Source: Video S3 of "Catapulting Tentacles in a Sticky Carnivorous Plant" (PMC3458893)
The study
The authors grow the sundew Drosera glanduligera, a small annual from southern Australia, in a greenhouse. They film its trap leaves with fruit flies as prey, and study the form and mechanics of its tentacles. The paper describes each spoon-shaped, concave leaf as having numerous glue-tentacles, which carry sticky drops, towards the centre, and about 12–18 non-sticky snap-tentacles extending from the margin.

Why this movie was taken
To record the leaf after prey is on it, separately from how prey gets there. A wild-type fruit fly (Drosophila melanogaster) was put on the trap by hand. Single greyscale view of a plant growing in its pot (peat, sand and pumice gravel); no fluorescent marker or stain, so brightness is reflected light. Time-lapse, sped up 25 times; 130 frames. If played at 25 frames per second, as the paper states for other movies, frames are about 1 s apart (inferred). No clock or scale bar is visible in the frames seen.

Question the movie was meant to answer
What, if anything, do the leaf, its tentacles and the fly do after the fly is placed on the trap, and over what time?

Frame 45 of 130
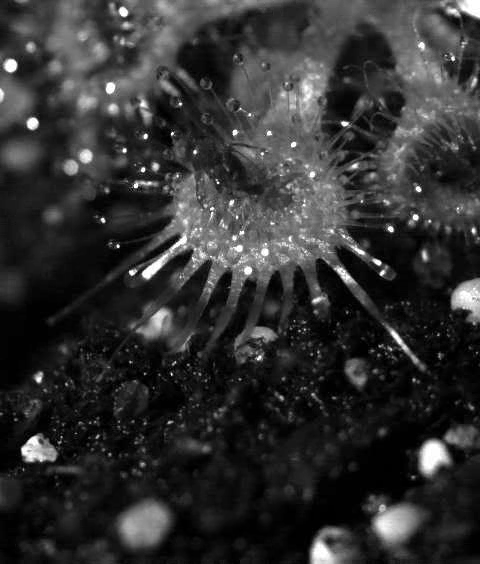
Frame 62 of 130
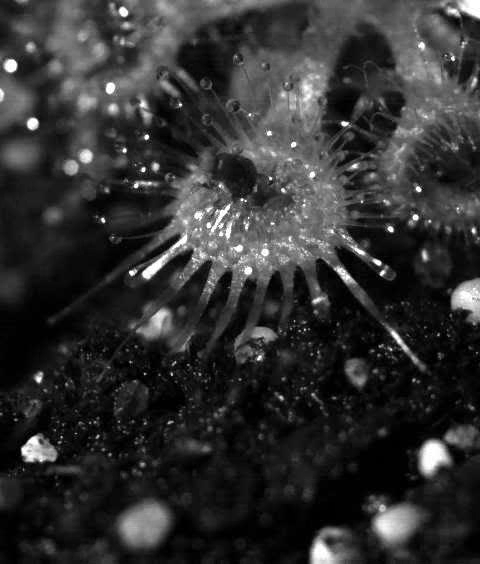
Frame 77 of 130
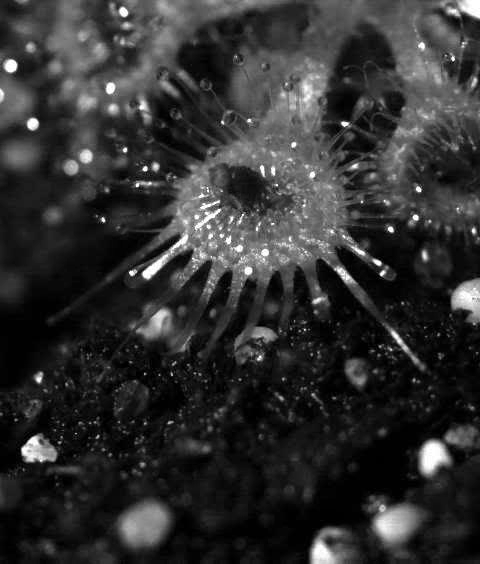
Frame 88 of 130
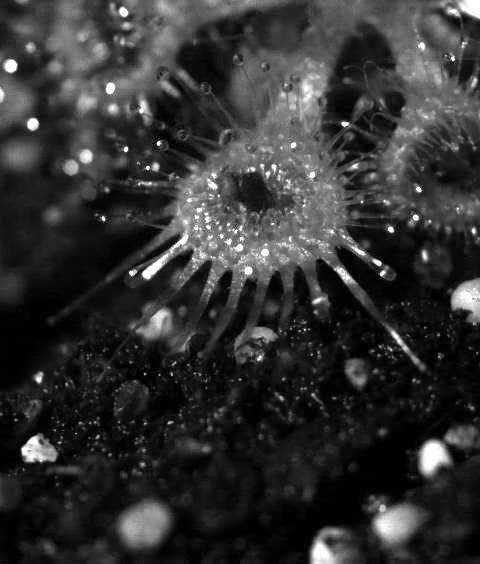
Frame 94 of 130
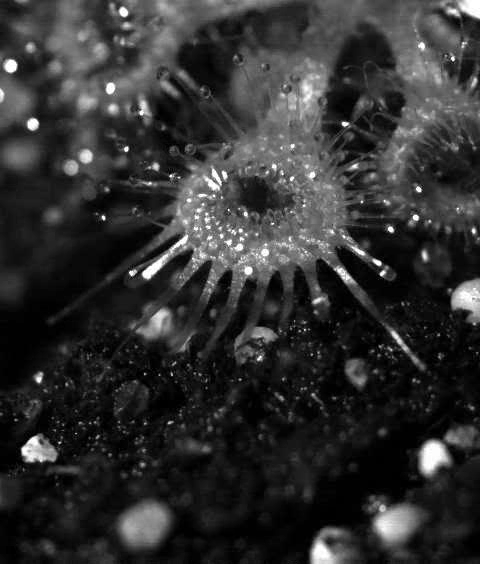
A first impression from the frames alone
Specular glints spread around the bowl, as if a recruitment front passes from gland to gland. Seen: persistent glints and streaks appear first on the soil-side floor near the entry flank (about frames 41-82). They then appear on the rear part of that flank (about 85-100), as a row along the rear wall (about 96-130), and last on the side facing the neighbouring trap (about 104-130). Streaks often point roughly toward the fly's current position. Inference: short inner stalks may tilt in turn, and the glints would then act as a natural angle gauge for glands too small to track one by one. The fly and its shadow move over the same period, so changing illumination could produce part of the order. The notes described these glints piecemeal and did not test them as one angular sequence.

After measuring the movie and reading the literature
Glints in sundew bowl mark bending stalks
After a fly lands in a sundew leaf, bright reflections appear patch by patch around the bowl, most probably because small sticky stalks bend, but the patches do not light up in one smooth order and cannot be told apart from the path of the fly.

When a fly is drawn into this sundew leaf, bright spots and streaks appear around the bowl. I asked whether they are real, whether they mark bending tentacles, and whether they form a recruitment front. The tests that would settle the cause, an inert bead, diffuse light or a second lamp, cannot be run on these movies.

The glints are real. New glint pixels rise about a hundredfold in the bowl, while gravel, the neighbouring leaf and the margin hardly change, and the camera is steady. Broadly, the soil-side entry flank lights first (frames 40-58), then the left flank and rear (43-102), and the right side last (103-117). But step by step the order is not smooth: of 17 steps between neighbouring sectors, 8 go later and 8 earlier. The rear right lights before the middle of the rear wall.

Changing stalk tilt is the best explanation for most glints. Of 67 glints born after frame 42, 23 slide outwards, 6 inwards and 38 neither; none of 35 control tracks moves. I infer that as a stalk curves, the point facing the lamp correctly travels down it. All 12 sectors with a measurable clearing time light 10-46 frames after the fly has left, so a retreating shadow is not enough. On the soil side glints grow while the fly moves net 0.4 pixel, which argues against simple dragging. On the right they brighten with diffuse light flat. At the rear, the fly is moving away and dragging or uncovering cannot be separated. One measurement disagrees: coarse flow in the 225-270 degree sectors is near zero although glints are plentiful. Wetting by mucilage is possible for glints that stay put.

The 'front' is unproven. Onset follows both angle and the time of first contact, which are tightly linked (0.81). Holding one constant, angle keeps 0.45 and contact 0.11. That does not favour my simpler contact account, but with one trap and non-independent sectors it does not establish a signal either.

Video S1, one more trap with the fly entering from the other side, repeats the glints on the entry side first, then the rear, with a quiet neighbouring leaf. Lighting differed. Video S2 ends too early.

The paper reports that glue-tentacles draw prey in within about two minutes; no figure plots this movie. Calcium imaging in another sundew already shows prey-centred recruitment. What remains new is small: sector timing and sliding glints in one trap.

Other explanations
1. Retreat of fly and shadow (0.15 as main cause; surely contributes at the rear). For: onset rises with clearing time (rho 0.67, n=12); rear sectors clear at f77-85 and light at f96-102. Against: 12 of 12 lags are positive (10-46 frames); levels exceed the no-fly baseline; 0-20 degrees brightens without diffuse change.
2. Passive drag of stuck stalks by the fly (0.2-0.25 contributor). For: streaks point to the fly; between f62 and f91 the fly moves 26 px as left and rear sectors light, so drag is not excluded there; it still moves 3.7 px (f101-121) as the right side lights. Against: soil-left glints grow at net fly movement 0.4 px; long rear tentacles sweep through clear space.
3. Plant signal passing gland to gland (0.15). For: partial rho with angle 0.45. Against: 8 of 17 steps go backwards, two arms, soil-right skipped; n=18 non-independent sectors of one trap.
4. Mucilage redistribution making surfaces shiny (0.15). Not excluded for the 38 of 67 glints that do not slide.
5. Drift, exposure or compression artefact (<0.03): controls flat, 0 of 35 control tracks move.

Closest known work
Nearest movement result: PMC3458893 (opened), the same movie and the same glue-tentacle bending; gives total duration only. Nearest on spread: PMC9335315 (opened), Drosera spatulata with GCaMP3: live flies evoke Ca2+ waves in tentacles under or close to the fly (14/20), and in nine experiments in tentacles not visibly touching. Same: prey-centred recruitment. Differs: calcium rather than bending, no order round a leaf. PMC9740574 (opened, passages): response time and angular velocity of single tentacles in two other species. PMC10181276 (abstract only): electrical signals in D. capensis. Left as new: sector-by-sector timing and glint sliding in one D. glanduligera trap. A search for highlights as a gauge of plant movement gave only optics papers.

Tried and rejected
Smooth single front: rejected (8 steps later, 8 earlier, 1 equal). Contact history as sole cause of order: not upheld (partial rho 0.11). My earlier statement that sectors without glints do not move: narrowed, since their texture (0.51-0.80) still changes more than controls (0.89-0.92), and 310 degrees shows some movement. Coarse optical flow: unreliable in glint sectors (-8.65 to +6.97 px) and near zero in 225-270 where glints are plentiful, so not used as proof. Rear-left tracks (120-150 degrees): 3 of 6 moved inward. The 220-degree patch moved in, then out. Ridge traces at 105 and 295 degrees jumped between features. Frame-to-frame fly centroid flickers; 5-frame medians used. First S1 onsets contaminated by a cut at frame 749; redone on 201-741. A check returned nothing; repeated as a check. No true tilt angle: lamp position unknown.

